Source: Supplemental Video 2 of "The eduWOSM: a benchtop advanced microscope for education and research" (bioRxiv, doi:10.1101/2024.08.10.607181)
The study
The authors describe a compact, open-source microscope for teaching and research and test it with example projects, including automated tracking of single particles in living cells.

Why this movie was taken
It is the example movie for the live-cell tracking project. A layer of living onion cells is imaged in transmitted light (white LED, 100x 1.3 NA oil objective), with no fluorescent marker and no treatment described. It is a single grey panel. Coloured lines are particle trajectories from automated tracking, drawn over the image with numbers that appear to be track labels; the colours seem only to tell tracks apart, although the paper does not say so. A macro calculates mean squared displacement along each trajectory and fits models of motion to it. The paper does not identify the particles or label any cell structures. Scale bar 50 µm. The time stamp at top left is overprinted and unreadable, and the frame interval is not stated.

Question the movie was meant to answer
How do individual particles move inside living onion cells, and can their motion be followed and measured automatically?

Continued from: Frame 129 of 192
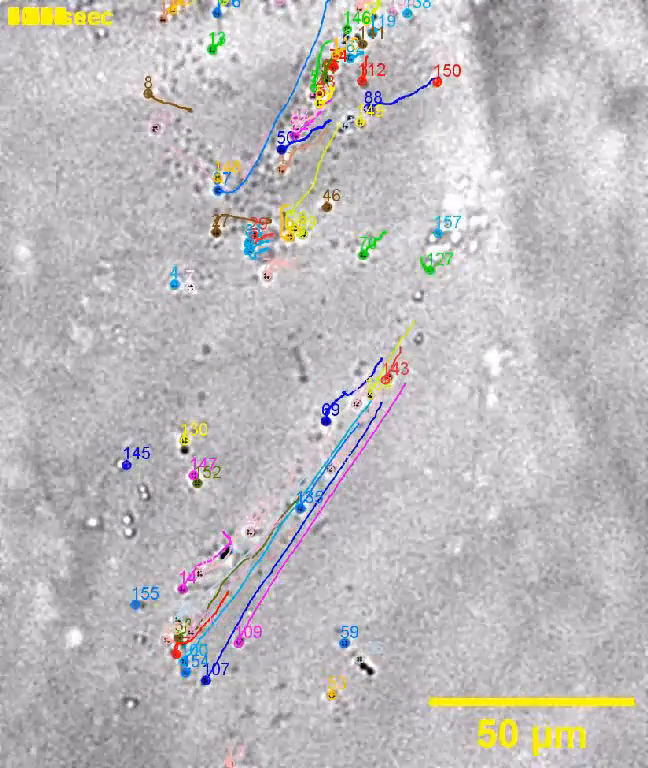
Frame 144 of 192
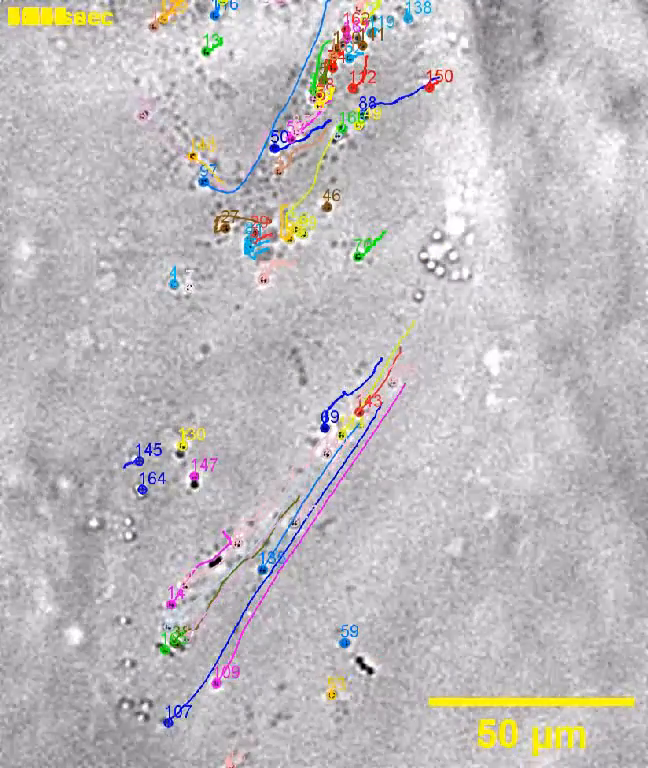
The stream keeps its heading, and its granules keep spreading apart in speed. Over 15 frames 135 covered about 18 µm, 107 about 14 and 109 about 11, so the gap between 107 and 109 widened by nearly 3 µm while 135 closed on 109 by about 6. 109's lag on a neighbouring path probably reflects weaker motor engagement or slower local flow. Upstream, 134 and 143 slowed to about 12 and 10 µm, yet a pale-track granule nearby made about 14, so the supply has not failed.

Granule 97 has now rounded the bend at the junction and left, about 4 µm, on a line about 3 µm beside the path of 148, which is ahead and covered about 8. This supports my guess that it was changing bundles, and suggests that an incoming route connects to outgoing ones there, probably through more than one branch.

Granules 100 and 154 lost their labels, but two bodies continue from those places toward the edge, now bright-centred and shadowed like others that left focus here, so carriage continued. Beside the stream, 145 moved about 3 µm partly against it, while 59 and 53 stayed still.

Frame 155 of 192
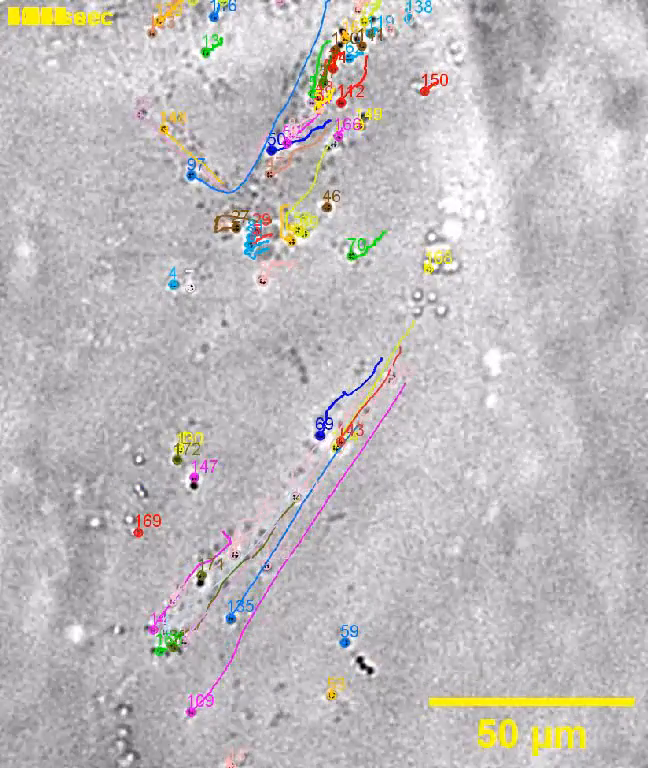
Granules in and beside the stream are still changing how strongly they are carried. Granule 134, which brought fresh traffic earlier, has almost stalled, moving only about 3 µm in 11 frames, while 143 came up about 9 µm to within 2 µm of it. It now sits near 69, long parked and creeping only about 2 µm, so local tethering or poor motor engagement is possible. No blockage spans the route, however: 135 advanced about 14 µm downstream, as did two pale-track granules by 12–13 µm.

The opposite change is clear in 14, once nearly immobile and now carried about 8 µm, with the dark pair (40 and 137) nearby moving about 5 µm. Weak drive has strengthened on that side, through motor recruitment or entrainment.

Granule 109 sped up slightly, but 135 still closed on it by about 5 µm. Beyond the junction, 148 went out about 9 µm and 97 only 3–4 µm, on lines now about 4 µm apart and diverging, so the two outgoing granules probably follow separate branches with different drive. Granules 59 and 53 remained still.

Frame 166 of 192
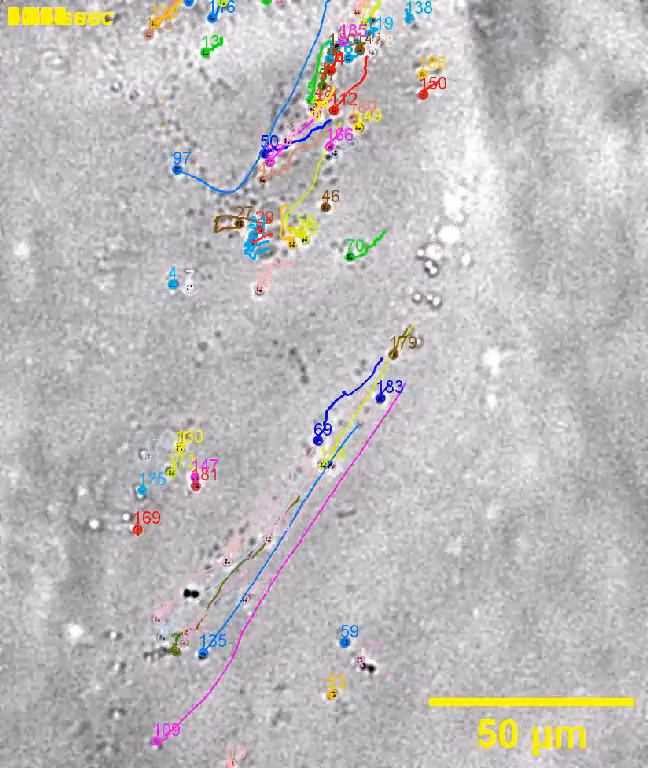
The stream is still being fed, and the stall I noted for 134 was brief: it moved about 6 µm in 11 frames, double its last distance. Granule 143 lost its track as it drew in beside 134, but a second dark granule remains there, so both were probably carried on together. That argues against firm tethering and fits reversible loss of motor drive. Upstream, newly tracked 179 moved at about 1.1 µm per frame, bringing in fresh traffic.

Downstream, 135 slowed to about 11 µm and matched 109, ending its catch-up. Granule 109 also bent away from the straight lane, so its track there probably curves or diverges.

In the dark pair beside the stream, 171 moved about 5 µm and its partner about 3, turning the pair sideways. Separate motor engagement or local shear could do this; rigid translation would not.

Beyond the junction, 148 again outran 97, about 9 µm against 3–4, before its track ended. Their lines are now about 5 µm apart, so this again compares two outgoing branches, the one 97 took being slower. Granules 59 and 53 stayed still, excluding drift.

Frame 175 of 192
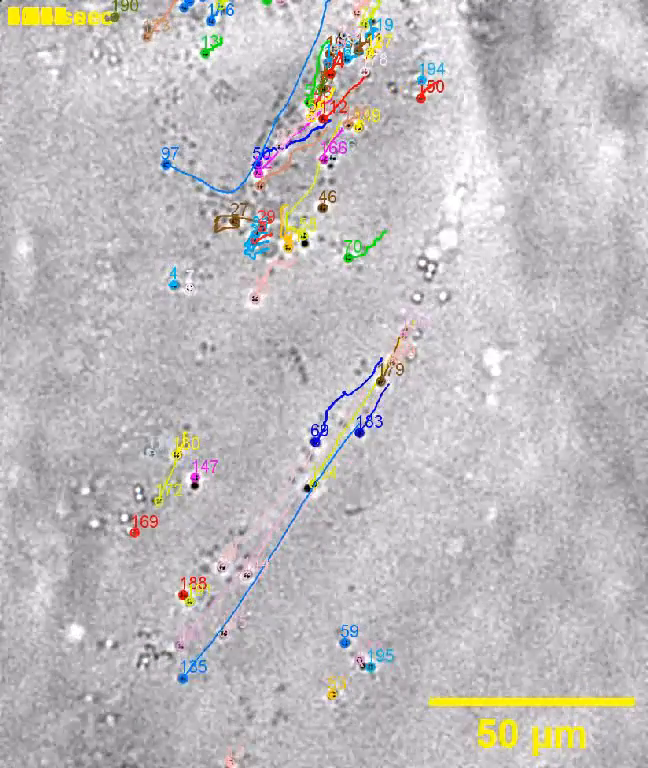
The two closely paired granules at 134 are being carried together, about 6 µm in 9 frames, without separating. The 134 label sits on the leading one until frame 174 and on the trailing one at 175, so the apparent overtaking is a tracking swap. Adhesion, a shared track or common local flow could all keep them together.

The stream keeps its heading. Granule 183 and two pale-track granules advanced about 10 µm, but 135 slowed further, to about 8 µm, and another pale-track granule a few micrometres from the fast lane moved only about 2 µm. Differences this sharp probably reflect uneven motor engagement or tethering.

Farther aside, 172 was carried about 8 µm downstream, while 130, beside which it had long been parked, moved about 2 µm and 147, within 10 µm, stayed still. Parking is therefore reversible, and one granule of a pair can be picked up alone. The dark pair, now 188 and 191, slowed to 1–2 µm but kept turning. Near the junction, 166 and 112 drifted about 3 µm each. Granules 59 and 53 remained still.

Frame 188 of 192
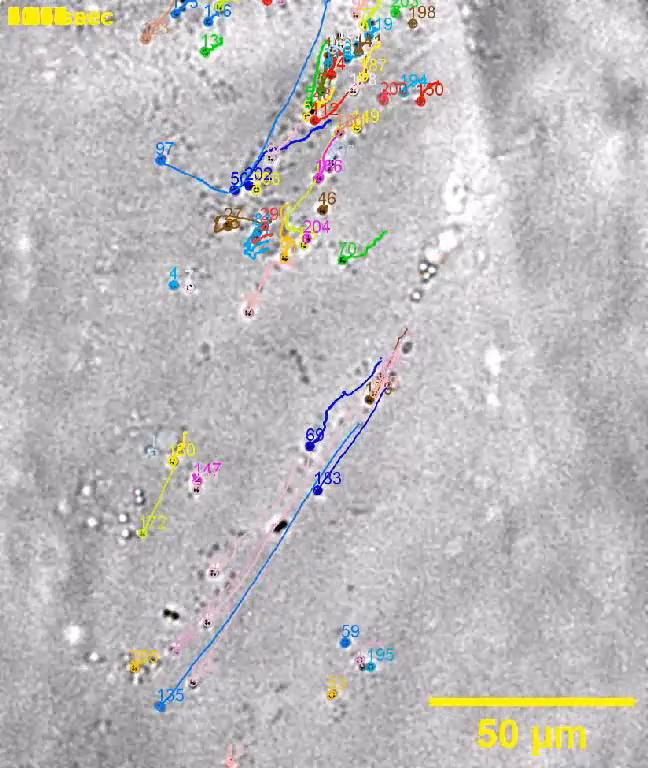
The stream keeps its heading, and the close dark pair has travelled on as a pair: the two granules stayed nearly touching for about 12 µm in 13 frames. Adhesion, a shared track or local flow could keep them together, and merging of their images probably ended 134's track.

Around them, speeds still differ sharply. Granule 183 ran about 17 µm, gaining about 5 µm on the pair, and two pale-track granules covered 14–15 µm. Yet 135 slowed to about 9 µm, and 179, upstream, to only 5 µm, while 69 crept about 2 µm. Patchy motor engagement still fits best. Beside the stream, the turning dark pair regained carriage, moving about 5 µm.

At the junction, 50 advanced about 8 µm to the bend that 97 rounded, with another granule close behind, supporting a reused route. Beyond it, 97 slowed to about 2 µm. Granules 59 and 53 stayed still.

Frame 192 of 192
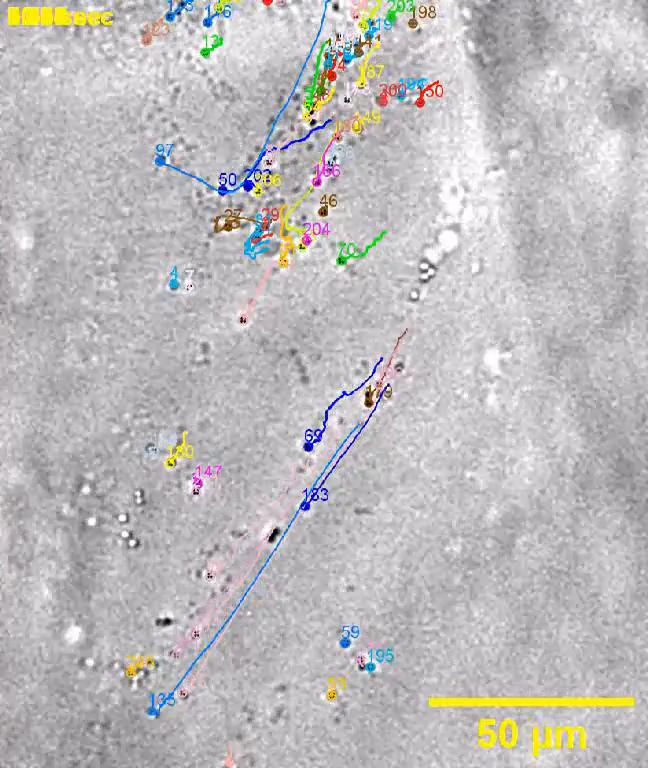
The stream is still running one way as the recording ends, with carried and nearly stationary granules side by side. Granule 183 advanced nearly 5 µm in 4 frames, about 1.2 µm per frame, while 135 covered only about 2 µm, 179 had almost stalled, and 69 stayed parked. The nearly touching dark pair moved about 3 µm together while tilting slightly, so the two remain associated, but adhesion and shared flow cannot be separated.

Granule 50 has now rounded the bend at the junction and started onto 97's outgoing strand, about 3 µm along, strengthening the case for a reusable connection there. The granule behind it, 202, barely moved, and 97 itself has stopped, so sharing a route does not guarantee carriage.

Overall, transport is directed but patchy and often reversible, which fits intermittent myosin engagement on aligned actin plus local fluid drag. Without labels or a frame interval, neither the mechanism nor speed per second can be settled.

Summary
Onion cell cytoplasm carries granules along lasting routes, while granules a few micrometres away stay almost still. Probably myosin XI pulls organelles along aligned actin bundles and moving cargo drags fluid with it, as shown in Nicotiana (PMC4591342); neither is labelled here. The frame interval is unknown, so times are frame numbers.

By frame 14 one-way traffic was clear on a nearly straight route, and it continued to frame 192, fed by successive granules (61, then 100, 107 and 109, then 135 and 183). Fast granules often covered 1–1.4 µm per frame; 107 travelled over 90 µm by frame 144. Speeds varied: 61 slowed by frame 39 where 31 had also been slow, and recovered by 49; 69 was carried about 10 µm between frames 14 and 38, then only crept; long-idle 14 was carried about 8 µm between frames 144 and 155. At the granule-rich junction, 97 came in, slowed near frame 129, rounded a bend by 144 and left on a line that diverged to about 6 µm from those of 21 and 148. Granules 53 and 59 never moved appreciably, excluding sample drift.

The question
The movie answers this partly. Three behaviours are clear: sustained directed runs (107 and 109, frames 67–144), stop-and-go or slow carriage (69 and 14), and near-immobility (53 and 59 throughout). Compact tangles around the junction suggest confined motion, but the frames alone cannot separate that from free diffusion or tracking error.

Automatic following works for long runs, up to about 108 µm for 109. However, tracks broke at the downstream end (12 after frame 21, 61 after 73, 107 after 144) while bodies, now bright-centred, kept moving there: they probably left focus, and transport had not stopped. Touching granules also broke or swapped tracks (23 and 38 near frame 39; 134 at 175). No mean squared displacement curves are shown, speed per second is unknown, and active pulling cannot be distinguished from fluid entrainment.

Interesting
1. Neighbouring granules differ sharply in speed, and some switch state (69, 14, 134). One pair ran from the junction, stayed parked together from about frame 107 to 153, and then only one of them (172) was carried off. This could mean intermittent motor engagement or tethering, for example to ER. I am confident of the switching, less of the cause. Test: label actin, ER and organelles, inhibit myosin or depolymerise actin, and segment tracks by state before fitting.

2. Granules 97 and 50 turned through the same bend (frames 144 and 192), 50 keeping within about 1 µm of 97's path, while 21, 105 and 148 left on other lines. The junction may connect actin bundles and send cargo into several branches of different speed. I am confident of the shared bend and separate lines, but bundle continuity is a guess. Test: image labelled actin in three dimensions while tracking granules.

3. Bright-centred bodies upstream of the stream turned into ordinary dark granules as they were carried along it (one pair between frames 75 and 95, later 135 and its neighbour), and dark granules turned bright-centred again at the far end. The stream probably runs through a tilted or curved cytoplasmic layer, with its ends out of focus. Such bodies gathered upstream, from a few at frame 1 to about ten near 132–162, then fewer. I am confident that the look changes along the route, less that the gathering is a real reservoir. Test: z-stacks, counting arrivals and departures.

